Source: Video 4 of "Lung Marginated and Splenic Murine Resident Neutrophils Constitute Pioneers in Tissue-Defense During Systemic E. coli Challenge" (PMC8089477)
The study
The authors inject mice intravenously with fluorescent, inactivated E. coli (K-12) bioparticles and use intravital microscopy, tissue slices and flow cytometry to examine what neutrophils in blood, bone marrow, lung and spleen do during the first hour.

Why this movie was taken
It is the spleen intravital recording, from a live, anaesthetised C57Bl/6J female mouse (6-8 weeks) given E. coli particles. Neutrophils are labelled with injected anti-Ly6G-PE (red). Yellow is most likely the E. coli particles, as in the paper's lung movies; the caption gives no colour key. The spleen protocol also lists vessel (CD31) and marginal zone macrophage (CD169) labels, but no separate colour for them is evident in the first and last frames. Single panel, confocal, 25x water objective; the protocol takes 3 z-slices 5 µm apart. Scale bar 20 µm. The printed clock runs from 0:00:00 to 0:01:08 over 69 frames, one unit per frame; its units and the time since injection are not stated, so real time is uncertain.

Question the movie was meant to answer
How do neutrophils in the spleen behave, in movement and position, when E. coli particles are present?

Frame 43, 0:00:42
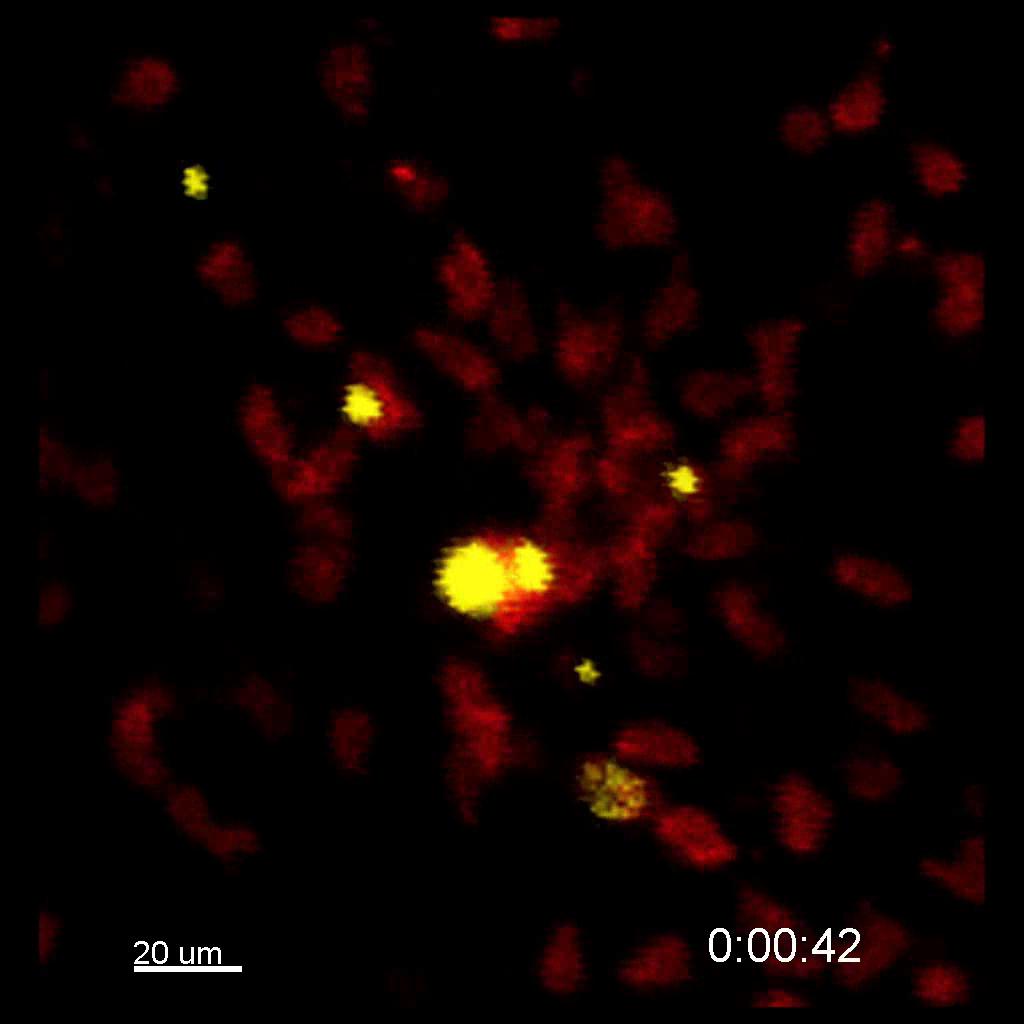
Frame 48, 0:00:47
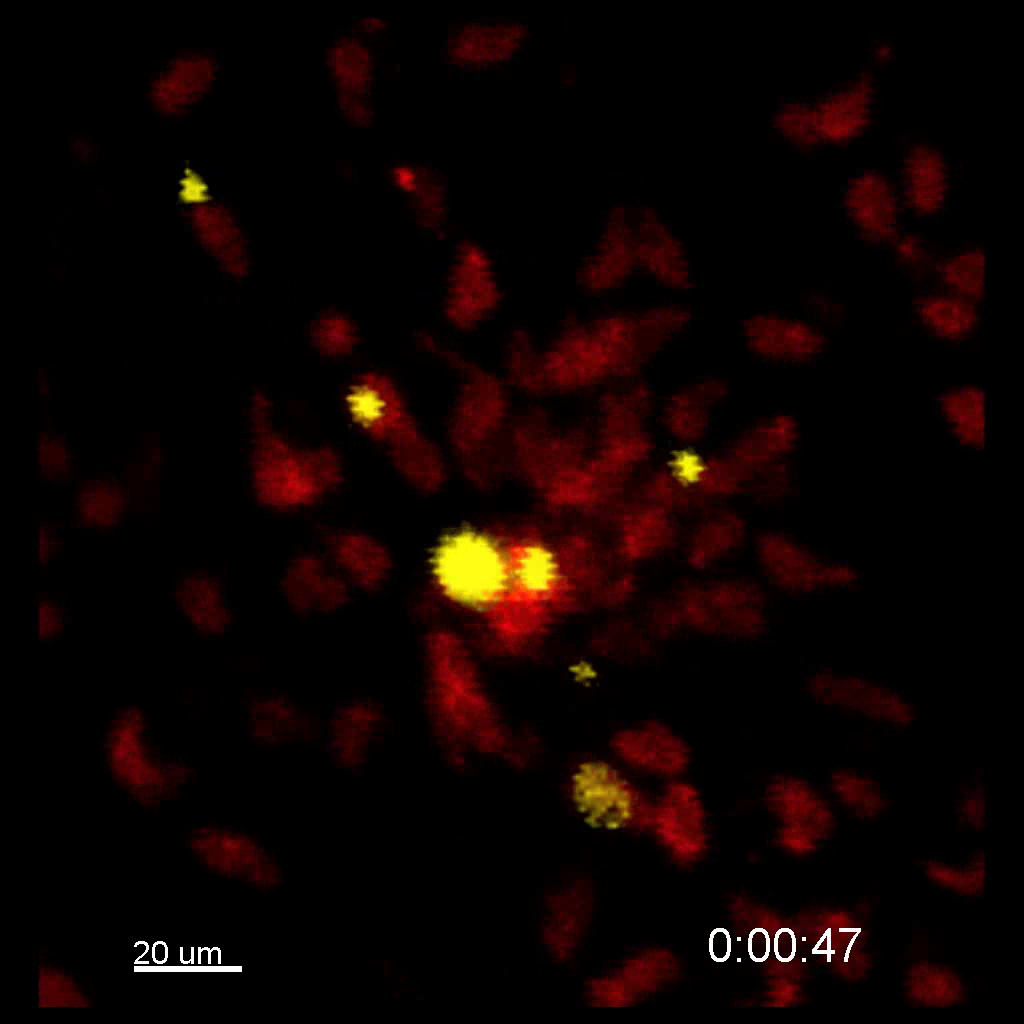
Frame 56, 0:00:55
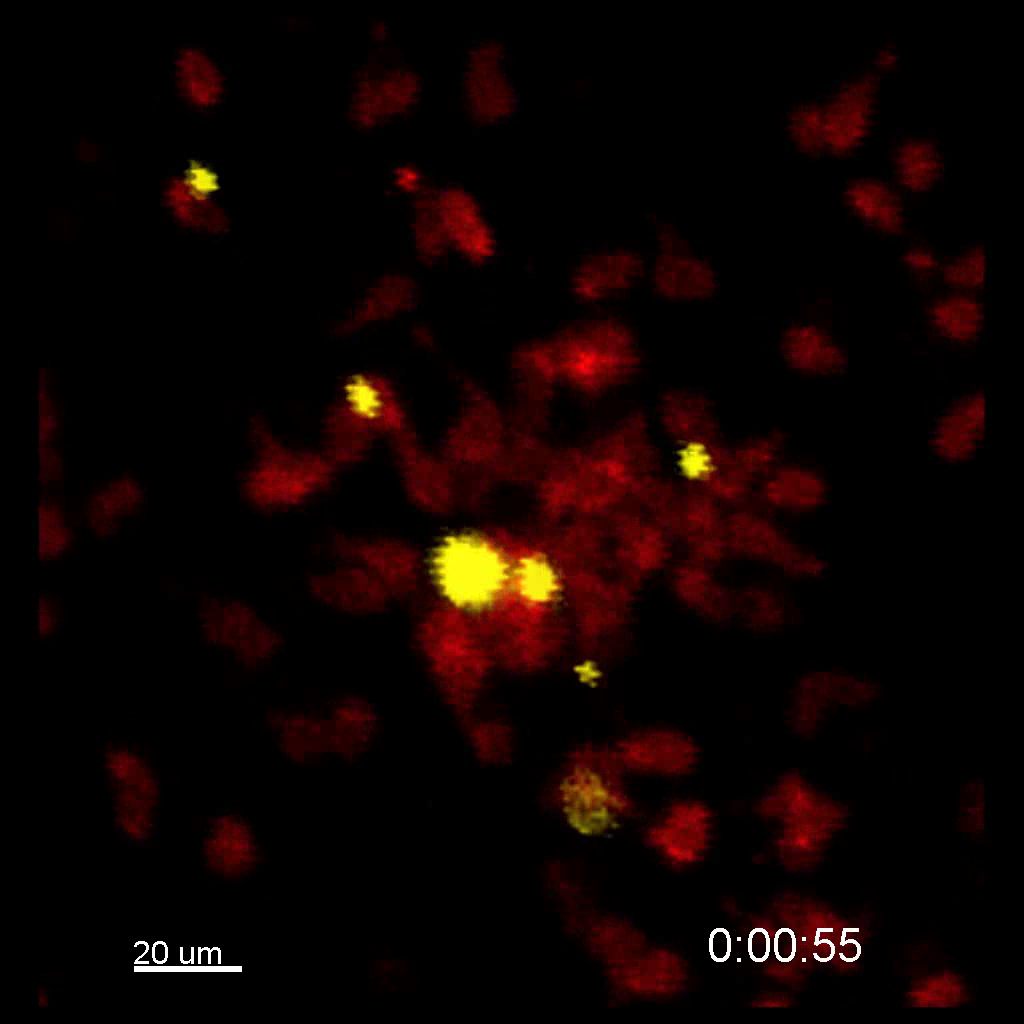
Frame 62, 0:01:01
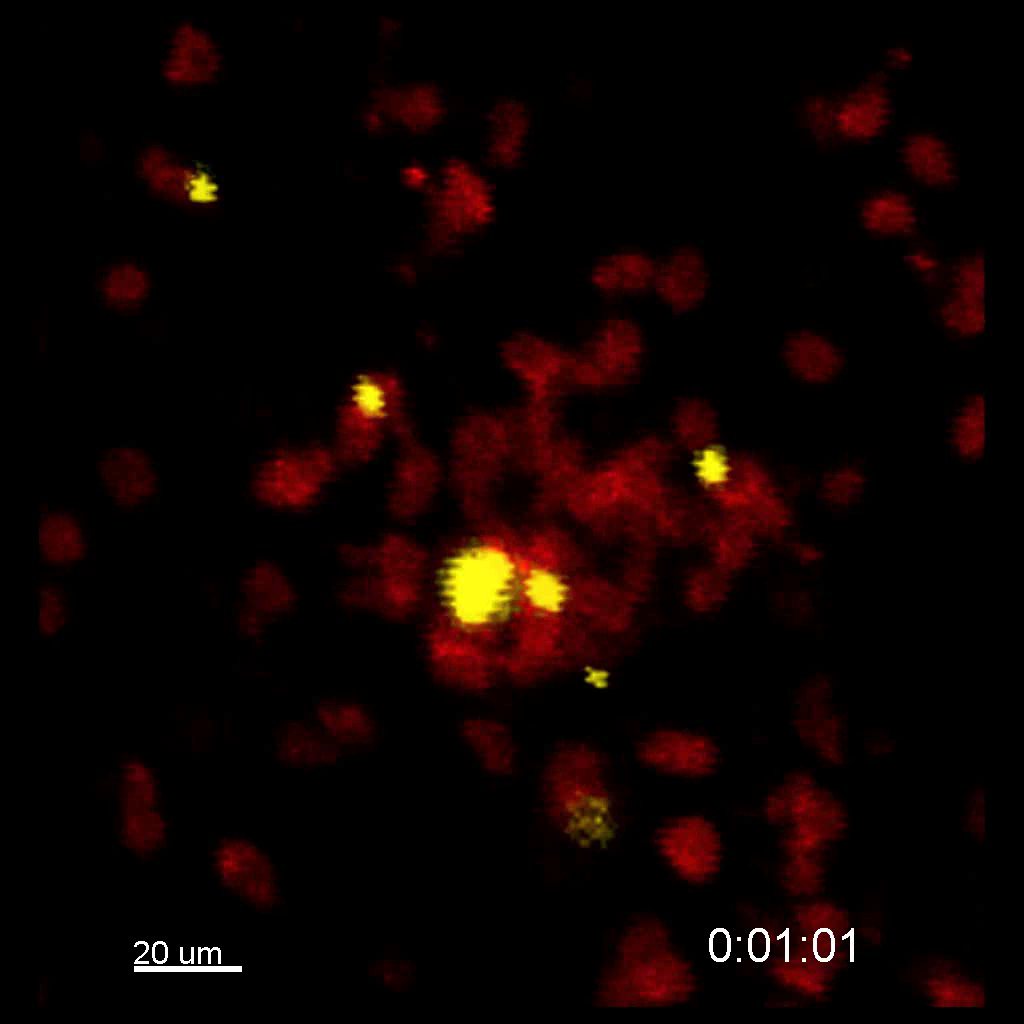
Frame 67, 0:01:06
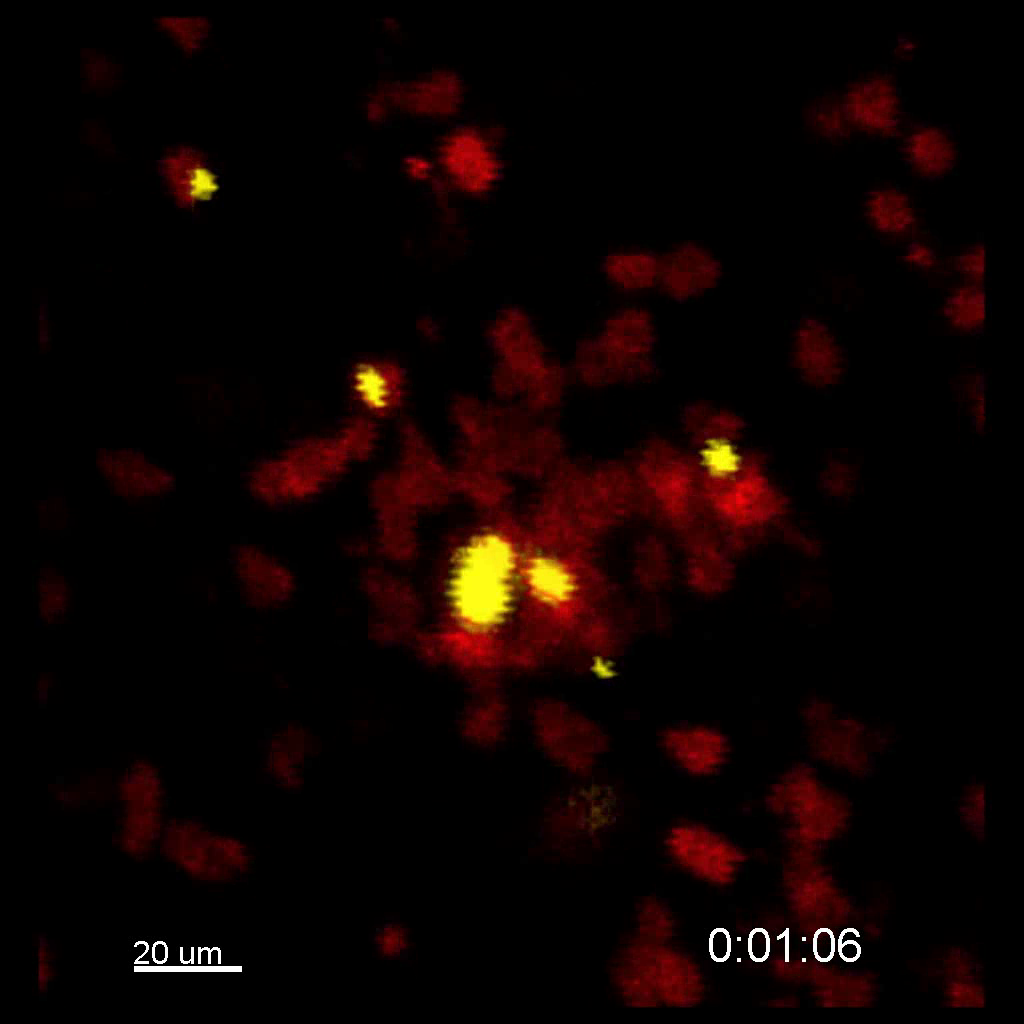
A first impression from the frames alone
The swarm is centred beside the largest particle mass, not on it. Seen: most Ly6G signal collects between the largest deposit and the right-hand small deposit, while the left margin of the larger lobe stays largely bare even at frame 69. A chemoattractant released evenly by the particles should give more even coverage. Inference: the source may be something unlabelled in that gap, such as a dead neutrophil, a macrophage or a vessel opening, or the two deposits together. Alternatively, tissue structure may block approach from the left, which is sparsely populated throughout.

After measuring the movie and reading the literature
Lopsided neutrophil swarm still homes on its particles
In one mouse spleen movie, neutrophils pile up mostly on one side of a large bacterial-particle deposit, yet most tracked cells (30 of 35) head toward the deposit, and its apparently bare side is touched later by dimmer cells; why one side fills more is untested.

Neutrophils swarming on a clump of bacterial particles might be expected to surround it. The first reader saw the swarm beside the largest clump, with its left side bare, and suspected a hidden attractor in the gap to the right. Why the swarm is one-sided cannot be settled here: vessels, macrophages and cell death are not visible, and there is one swarm in one spleen movie.

The lopsidedness is real. The Ly6G mass is centred up and to the right of the two-lobed deposit, by 30 µm at first and 18 µm at the end; another window gives only 8-11 µm. The bare left margin is not real as stated: the west contact band is 4% occupied at f41-48, 95% at f56-62 and 60% at the end. Those cells are dim, and at strict thresholds the left still looks thin. Near-saturated yellow hides any Ly6G on the deposit.

The first reader's own refuting test was recruits converging on the deposit. At f34-48, 30 of 35 tracks head toward the larger lobe and 31 of 35 toward the smaller, against 20 of 36 for each before the swarm; drift correction changes little. 26 of 35 point better at the small lobe than at the gap. Best convergence points lie at or near the lobes, above a random-direction null. Against this, the gap is not excluded in f38-48 alone, convergence fades after f42-50, and at f56-68 only 10 of 31 tracks head in, whether from dispersal or failed tracking in the crowd.

I first blamed a standing surplus of neutrophils on the upper right. That failed: the two sides were about equal at f2-17 (ratio 0.8-1.2). The surplus grew to about 2:1 by f26-33, ahead of the strong homing phase, and stayed there. Early one-sided recruitment, drift or focus change could each produce this; none was tested.

Which part of the deposit attracts is open. A bright neutrophil abuts it before the swarm and the density peak stays near the small lobe, as a pioneer-neutrophil swarm would predict (PMC8298094), but tracks split 19 to 16 between lobes.

The paper already reports migration toward E. coli and clustering; its spleen figures show no frame of this movie and no measure of offset. Directed homing to splenic bacterial foci is known (PMC3063765). What remains is a description of one lopsided swarm, of low interest.

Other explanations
(a) Neutrophil-held focus on the right of the deposit as the cause of the lopsidedness (about 15%): a tailed bright Ly6G cell abuts the deposit at f29, a second process merges at f33-36, a small lobe is resolved by f41, and the density peak hugs it. Against: tracks do not favour either lobe (19 of 35 vs 16 of 35); the NE excess already begins at f18-33, before the small lobe separates; no death, calcium or LTB4 reporter. (b) Unlabelled source out in the gap (about 10%): 9 of 35 tracks point better at the gap than the small lobe and f38-48 alone does not exclude it; disfavoured by the convergence points. (c) Right small deposit as co-attractant: index 0.26, 7 of 35 tracks favour it; late, Ly6G does collect beside it and at f56-68 it is the least negative target (0.09). (d) Tissue barrier on the left: not complete, since the W margin is reached from f49; the lower-left stays sparse, but no label shows structure. (e) Uneven supply from outside: partly against, as no excess at f2-17; drift or focal change bringing in a richer region during f18-33 is untested. (f) Display: masked yellow, dim left cells and 3 z-slices exaggerate bareness but do not produce the whole asymmetry.

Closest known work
Nearest: PMC8089477 (opened), the same movie: migration towards E. coli and clustering reported; not reported is track convergence, side-by-side coverage or the offset. PMC3063765 (opened, passages): spleen intravital, LysM-GFP myelomonocytic cells home by directed motility on Listeria foci held by dendritic cells, with the same homing-angle test; differs in live bacteria and 48 h, and no asymmetry result in the passages read. PMC8298094 (opened, passages): zebrafish swarms around one rounded pioneer neutrophil; same idea as rival (a), differs in organism and in imaging pioneer chromatin release. PMC7372224 (opened, passages): contact-triggered calcium and LTB4 signals in clustering neutrophils of zebrafish wounds. PMC9038224 (opened, passages): review; swarms can form without dying neutrophils, including on heat-killed S. aureus particles. A search for off-centre swarms returned no paper on this geometry. What is left as new is only a description of one lopsided swarm.

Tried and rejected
Upper-right supply bias from the start: rejected, NE/SW 0.8-1.2 at f2-17; an earlier figure of 1.9:1 used f16-36, when the excess was already building. Permanently bare left margin: rejected at thresholds 10-25, still thin at 40-60. Source in the gap: disfavoured, not excluded. Right small deposit as the centre: 28 of 35 tracks favour the small lobe over it. Drift: small deposits shift about 10-16 µm; repeating the track counts with drift subtracted did not change the result. Separating the two lobes: failed. A transient index of 0.73 at f14-20 (n=14) shows short windows are noisy. The density peak before f41 jumps to unrelated cells.

